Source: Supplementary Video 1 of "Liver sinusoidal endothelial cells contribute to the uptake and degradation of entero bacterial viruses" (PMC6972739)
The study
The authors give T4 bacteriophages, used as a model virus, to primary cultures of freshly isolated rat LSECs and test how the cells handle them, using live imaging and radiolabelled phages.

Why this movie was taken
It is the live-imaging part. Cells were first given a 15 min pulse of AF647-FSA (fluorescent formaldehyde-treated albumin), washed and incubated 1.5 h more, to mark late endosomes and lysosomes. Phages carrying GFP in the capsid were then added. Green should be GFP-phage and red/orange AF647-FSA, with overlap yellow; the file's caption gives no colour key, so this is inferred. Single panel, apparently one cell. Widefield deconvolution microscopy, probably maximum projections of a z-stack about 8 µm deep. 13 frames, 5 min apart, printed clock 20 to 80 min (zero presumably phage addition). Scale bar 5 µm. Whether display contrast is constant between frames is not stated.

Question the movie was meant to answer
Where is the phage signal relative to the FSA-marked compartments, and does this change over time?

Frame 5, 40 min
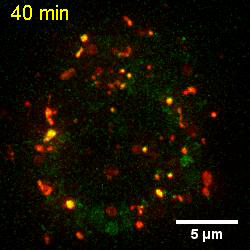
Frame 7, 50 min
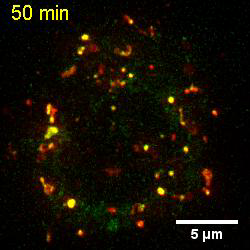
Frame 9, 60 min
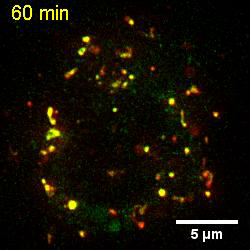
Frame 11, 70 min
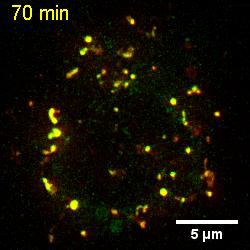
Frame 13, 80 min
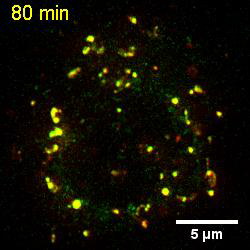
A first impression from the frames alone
Lysosomal GFP rises in many compartments with little visible phage-carrier traffic to supply it. Seen: between 35 and 50 min GFP rises in many separated FSA compartments. The two large FSA-poor phage bodies keep most of their signal to 40 min, and few small GFP-only vesicles are seen approaching. Known: GFP is dimmed by acidity, and carriers holding one or a few phages may fall below detection. Inference: phage may arrive through many tiny, short-lived carriers or brief contacts and become visible only once concentrated. Alternatively, part of the rise could be unmasking of phage already inside, for example through a rise in lysosomal pH, or autofluorescence build-up under illumination. These readings differ greatly for uptake kinetics, and the movie cannot separate them.

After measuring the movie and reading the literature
Phage glow fills lysosomes at different times
In one liver cell, green virus signal builds up at different times in about fifty pre-marked digestive compartments; the movie cannot trace most of the supply, because typical carriers would be too dim or too brief to see, although one of two large green bodies empties next to a compartment that brightens.

Rat liver endothelial cells whose late endosomes and lysosomes were marked with red albumin were given GFP-carrying T4 phage. The first reader saw green rise in many red compartments and asked where it came from.

What could not be tested comes first. There is no red-albumin-only light control, no pH probe and no fast imaging, so this movie cannot prove the cause. A general test for visible hand-over also failed: 28 green spots that vanished near a red compartment were not followed by more gain there than 73 that stayed (p = 0.82).

The rise itself is real in this one cell. Over 56 red sites green climbed from 7.6 to 91.8 units between 25 and 80 min, and positive sites from 16% to 89%, while control positions did not rise. It survives larger discs and re-centring on each moving compartment. A red-poor body at the bottom faded meanwhile, so the display was not simply brightened.

Compartments fill at their own times. Half-times scatter by 9.0 min over 51 sites; one common curve with measured noise gives 5.8, at most 7.1. There is no spatial order. That favours separate deliveries over a cell-wide pH rise or light-driven glow, but independent changes in each compartment remain possible.

The supply is only partly visible. Diffuse green outside the red compartments falls as they fill, yet from 45 min it covers a third of the gain. One of the two large green bodies empties between 40 and 45 min beside a compartment whose gain ranks first of 56 at fixed positions and third after re-centring. About half the lost light is recovered. It is a single event. Artificial spots holding slightly more than a typical 5-min gain were found in about a quarter of trials, but spots as bright as the largest gains were nearly always found. So sparse traffic is expected for small or brief carriers and says little about how delivery works.

The paper already says single phages are undetectable, appear once clustered, and then accumulate gradually in these compartments; Figures 2 and S3 show the time course. A follow-up with an Alexa-488-labelled phage saw similar accumulation. Kissing and fusion with lysosomes are well known. The finding is largely ordinary.

One side point deserves a check: the stated dose appears to be only a few infectious phages per cell (inference with an assumed dish area), so much of the green may be non-infectious particles or GFP-bearing protein, or the titre may be understated.

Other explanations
1. Unmasking by rising lysosomal pH (about 13% as main cause; a minor part is not excluded). For: GFP is reported quenched in acidic lysosomes; total cell green rises about 20% from 45 to 80 min; vanishing spots do not predict gain. Against: filling is asynchronous beyond noise with no spatial order, and an Alexa-488-carrying phage behaves alike. Independent pH change in each compartment would still fit.
2. Autofluorescence build-up or AF647 photoconversion (about 10%). For: no FSA-only light control found in text, figures or supplement; late green correlates with late red across sites (rho 0.93); the follow-up study added a dye because of cell autofluorescence. Against: gain correlates negatively with red loss (rho -0.36); photoblueing of other far-red dyes is 20-100 times dimmer than normal dyes at 488 nm (AF647 not tested there); asynchrony.
3. Display rescaling, drift, focus or compaction (under 5%). Bottom body fell while sites rose; null sites stayed flat; frame-to-frame drift at most about 2 px; rise persists in discs of 6 and 8 px and after re-centring.
4. Kiss-and-run rather than full fusion: known in other cells; 5-min frames cannot tell them apart, so the first reader's 'brief contacts' are untested.

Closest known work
PMC6972739 (source, opened): nearest. Same movie; gradual accumulation and the single-phage detection limit already stated. Left as new: per-compartment timing spread, one emptying-body event, a detection-limit measurement, all from one cell.
PMC10964407 (opened in part): same group; Alexa-488-labelled K1F-gfp joins FSA-647 compartments from 35 min and accumulates to 95 min, also seen in non-FSA compartments. Different phage, confocal, 2x10^9 PFU per dish.
PMC5026700 and PMC8186482 (opened in part): delivery to lysosomes by kissing and full fusion; same mechanism class, fibroblasts or HeLa, no phage.
PMC11864615 (opened in part): GFP is quenched in lysosomes.
PMC11543600 (opened in part): far-red photoblueing, weak at 488 nm; other dyes.
PMC10602308 and PMC3528736: search results only.

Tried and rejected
Came out against my reading: vanishing GFP-only spots do not predict gain of the nearest FSA site (28 against 73, p = 0.82); the docked site falls from rank 1 to rank 3 of 56 when re-centred; no neighbour gain at the bottom body (12.5 near, 11.4 far); late gain exceeds loss of diffuse green threefold; some gains exceed the visible-carrier limit.
Rejected as causes: rescaling, drift, compaction, site movement; one shared curve for all compartments; red loss becoming green gain. Spatial wave or neighbour effect: none found. Whole-cell mass balance is limited by clipping, projection and early background fall. A paper on LSEC autofluorescence could not be opened.

